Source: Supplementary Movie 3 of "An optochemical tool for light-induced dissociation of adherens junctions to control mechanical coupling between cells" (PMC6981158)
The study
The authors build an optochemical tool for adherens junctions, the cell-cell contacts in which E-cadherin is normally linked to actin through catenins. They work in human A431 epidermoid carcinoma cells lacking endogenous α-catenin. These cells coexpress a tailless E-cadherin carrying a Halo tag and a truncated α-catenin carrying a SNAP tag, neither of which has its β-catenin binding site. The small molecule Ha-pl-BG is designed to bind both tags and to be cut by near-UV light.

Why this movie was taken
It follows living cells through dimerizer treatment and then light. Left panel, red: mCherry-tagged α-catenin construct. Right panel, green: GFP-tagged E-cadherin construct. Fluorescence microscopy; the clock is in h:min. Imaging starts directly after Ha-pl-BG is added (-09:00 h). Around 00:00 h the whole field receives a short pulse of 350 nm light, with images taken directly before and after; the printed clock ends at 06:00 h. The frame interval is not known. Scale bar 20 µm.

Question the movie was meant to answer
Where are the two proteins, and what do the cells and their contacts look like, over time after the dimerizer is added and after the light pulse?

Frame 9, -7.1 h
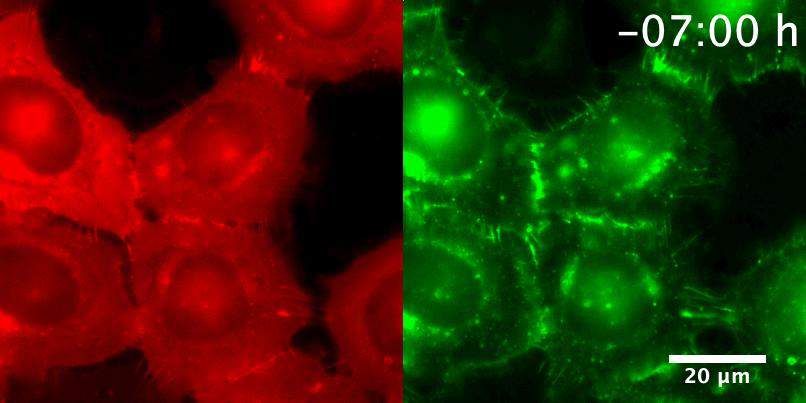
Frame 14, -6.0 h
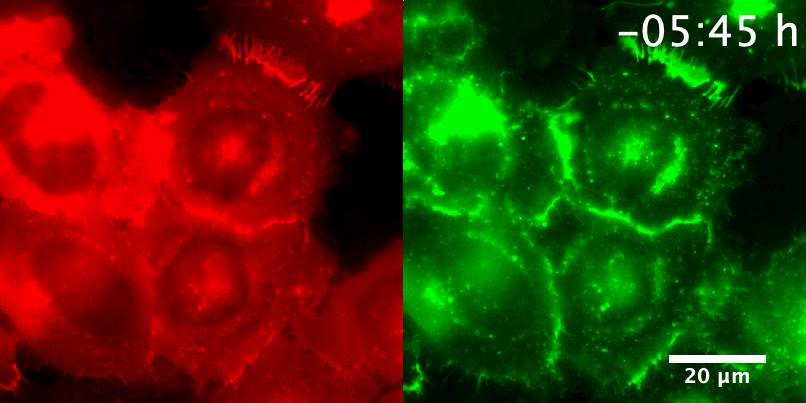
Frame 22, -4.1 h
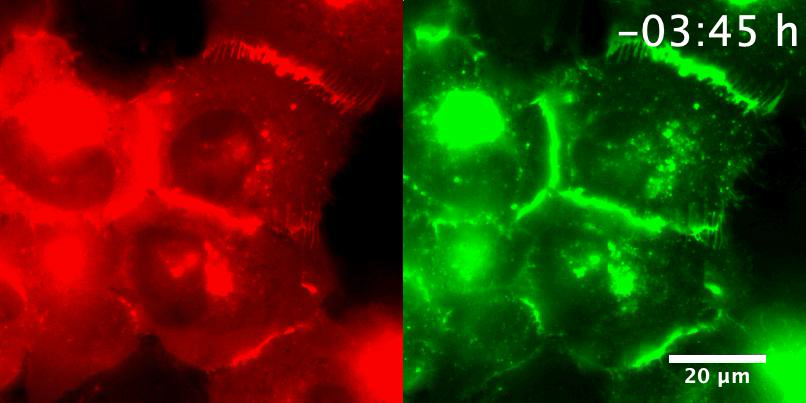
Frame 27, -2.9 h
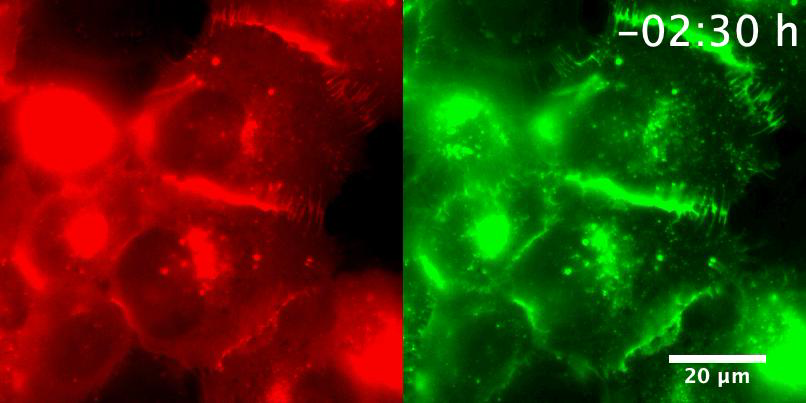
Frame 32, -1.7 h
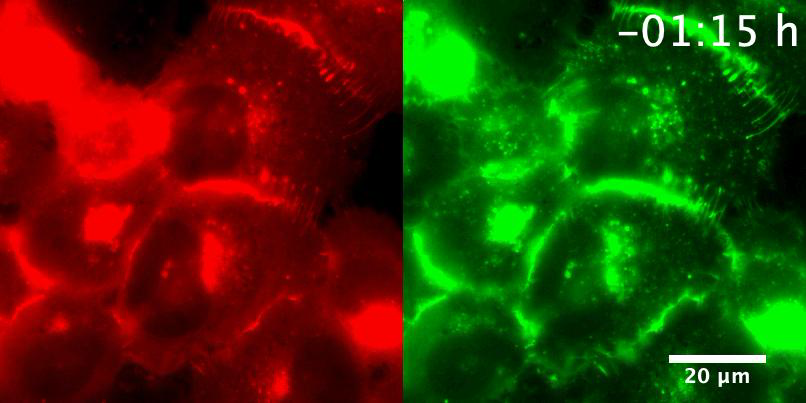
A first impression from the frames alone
The perinuclear compartment moves beside the nucleus while junctions are linked and back over it after the cut. Seen: early on, the upper central cell has a compact spot or star over the nucleus, and the lower cell has arcs around its nucleus. From about -05:00 to 00:00 both cells hold the compartment as a crescent or cluster on the side of the nucleus away from their left-hand junctions, and the upper cell's nucleus sits close to its left border. After the cut the nucleus looks more central and E-cadherin forms an aster-like spot over it. Known: in other cells cadherin contacts can bias nucleus and centrosome position. Inference: one cadherin-α-catenin link, without β-catenin or p120 binding to this cadherin, may be enough to set that axis reversibly. Simple flattening followed by thickening, with a focus change, could give the same picture.

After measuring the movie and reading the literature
Nucleus sits off-centre in two linked cells
In two of two tracked cells in this movie the nucleus lay well off to one side while the artificial contacts were linked and nearer the middle once they were cut, so an internal E-cadherin cluster looked first beside and then over it; the cause was not tested.

The tests that would decide the cause cannot be run: none of the movies opened has a z-stack, nuclear dye, centrosome or endosome marker, and only one other movie follows cells through linking at this magnification. The available control went partly against the claim.

What is seen, in two of two tracked cells in one field, is a change of geometry. The nucleus goes from about 3 µm off the cell centre at -05:45 h to 8-10 µm just before the light pulse, and is 3-6 µm off afterwards; the E-cadherin cluster is 8-11 µm from the nuclear centre in the linked state and 1-6 µm after the cut. The move off-centre is larger than a generous outline error. The step at the cut is not: its error ranges overlap in both cells.

The title's wording, that the compartment moves, is too simple. In the lower cell the cluster stays within 3.4 µm of the cell centre while the nucleus shifts. In the upper cell, a central spot and a flank crescent coexist for hours, and the crescent itself starts 7 µm off-centre. At the cut, cell shape, height, free probe and image detail all change together in widefield images, so projection contributes. It is not the whole story, since the lower cluster takes about 45 minutes or more to lie over the nucleus.

In the photostable Ha-BG control, one of two measured cells shows off-centring on linking, 4.7 to 12.7 µm. The other does not, and its cluster is 7-12 µm from the cell centre. After light, without cleavage, the first cell's nucleus also comes back to 4.9 µm as a neighbour rounds up, although its cluster stays 8-12 µm from the nucleus. In Movie 1, two linked cells have the cluster over the nuclear area. Direction relative to contacts follows no rule.

The likeliest account is that spreading and shape change displace the nucleus and rounding returns it. Compartment identity is inferred; the nearest opened paper places internalised E-cadherin in the perinuclear recycling compartment of A431 cells. The idea that no β-catenin is needed fails, because these junctions recruit it.

Fig. 4a shows the same cells and Supplementary Fig. 3 the Ha-BG control; both plot only junction profiles, and the text never mentions the nucleus. What is left as new is small: off-centring with a removable link, in two cells, cause untested.

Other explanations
1. Projection, focus and thickness change (about 30%). For: abrupt fine-detail change at the cut, upper cluster over the nucleus at once, widefield live imaging at 63x with no z-stack described; the offset step at the cut is within placement error. Against: offset before the cut changes gradually beyond that error; the lower cluster takes about 45 min or more.
2. A polarity cue from the cadherin-α-catenin link that sets a reversible axis (about 10%). For: in both central cells the nucleus lies toward the left-hand junctions. Against: both cells also have strong junctions above or below; in the Ha-BG right cell nucleus and cluster lie between two junctions; the Ha-BG left cell has no such shift; Movie 1 cells have the cluster over the nucleus; the Ha-BG nucleus recentres without cleavage.
3. Newly internalised E-cadherin builds the later spot (about 10%, can coexist). For: green spots over the upper nucleus brighten over hours; perinuclear E-cadherin after junction loss is known in A431. Against: a spot is there in the first after-cut frame and before the cut.
4. Chance drift or a light effect. Not excluded with two cells in one field; the Ha-BG cluster staying 8-12 µm off the nucleus after light argues against a light effect on the cluster only.

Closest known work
Nearest opened: PMC2640460 (passages). A431 cells whose junctions are dissociated by LPA accumulate E-cadherin and β-catenin in a transferrin-positive perinuclear recycling compartment at one side of the nucleus. Same: cell line, kind of compartment, junction loss. Differs: fixed cells, cluster rises after dissociation, nuclear centring not measured in the passages read. Left as new: only live nuclear off-centring with a removable link, in two cells.
PMC4357431 (opened, passages): α-catenin recruits CAP350 to junctions, through the VH1 domain, for microtubule reorganisation in MDCKII. Differs: no lateral nuclear axis; that N-terminal domain is probably missing here (inference).
PMC2712957 and PMC2736861: could not be opened. I recall them as Dupin 2009 and Desai 2009, reporting cadherin control of nucleus/centrosome position; leads from memory only.
PMC2930853 (abstract only): E-cadherin orients centrosomes toward the junction in fly germline stem cells.

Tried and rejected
Automatic spot fraction inside the nuclear ellipse: rejected, junctions entered the region. Registration of frames 38 and 40 (correlation 0.14): too poor for drift correction; neighbouring bright clusters move about 10-20 px the same way, so offsets are given relative to the cell. 'The cluster always marks the cell centre': rejected after the Ha-BG left cell (7.1-11.7 µm off) and the upper cell's early crescent (7.2-7.3 µm off). 'Always away from junctions': rejected by the Ha-BG right cell. 'Fast elastic return at the cut': not kept, because the 38-to-40 step overlaps under placement error. Movie 2 checked and unusable for this.

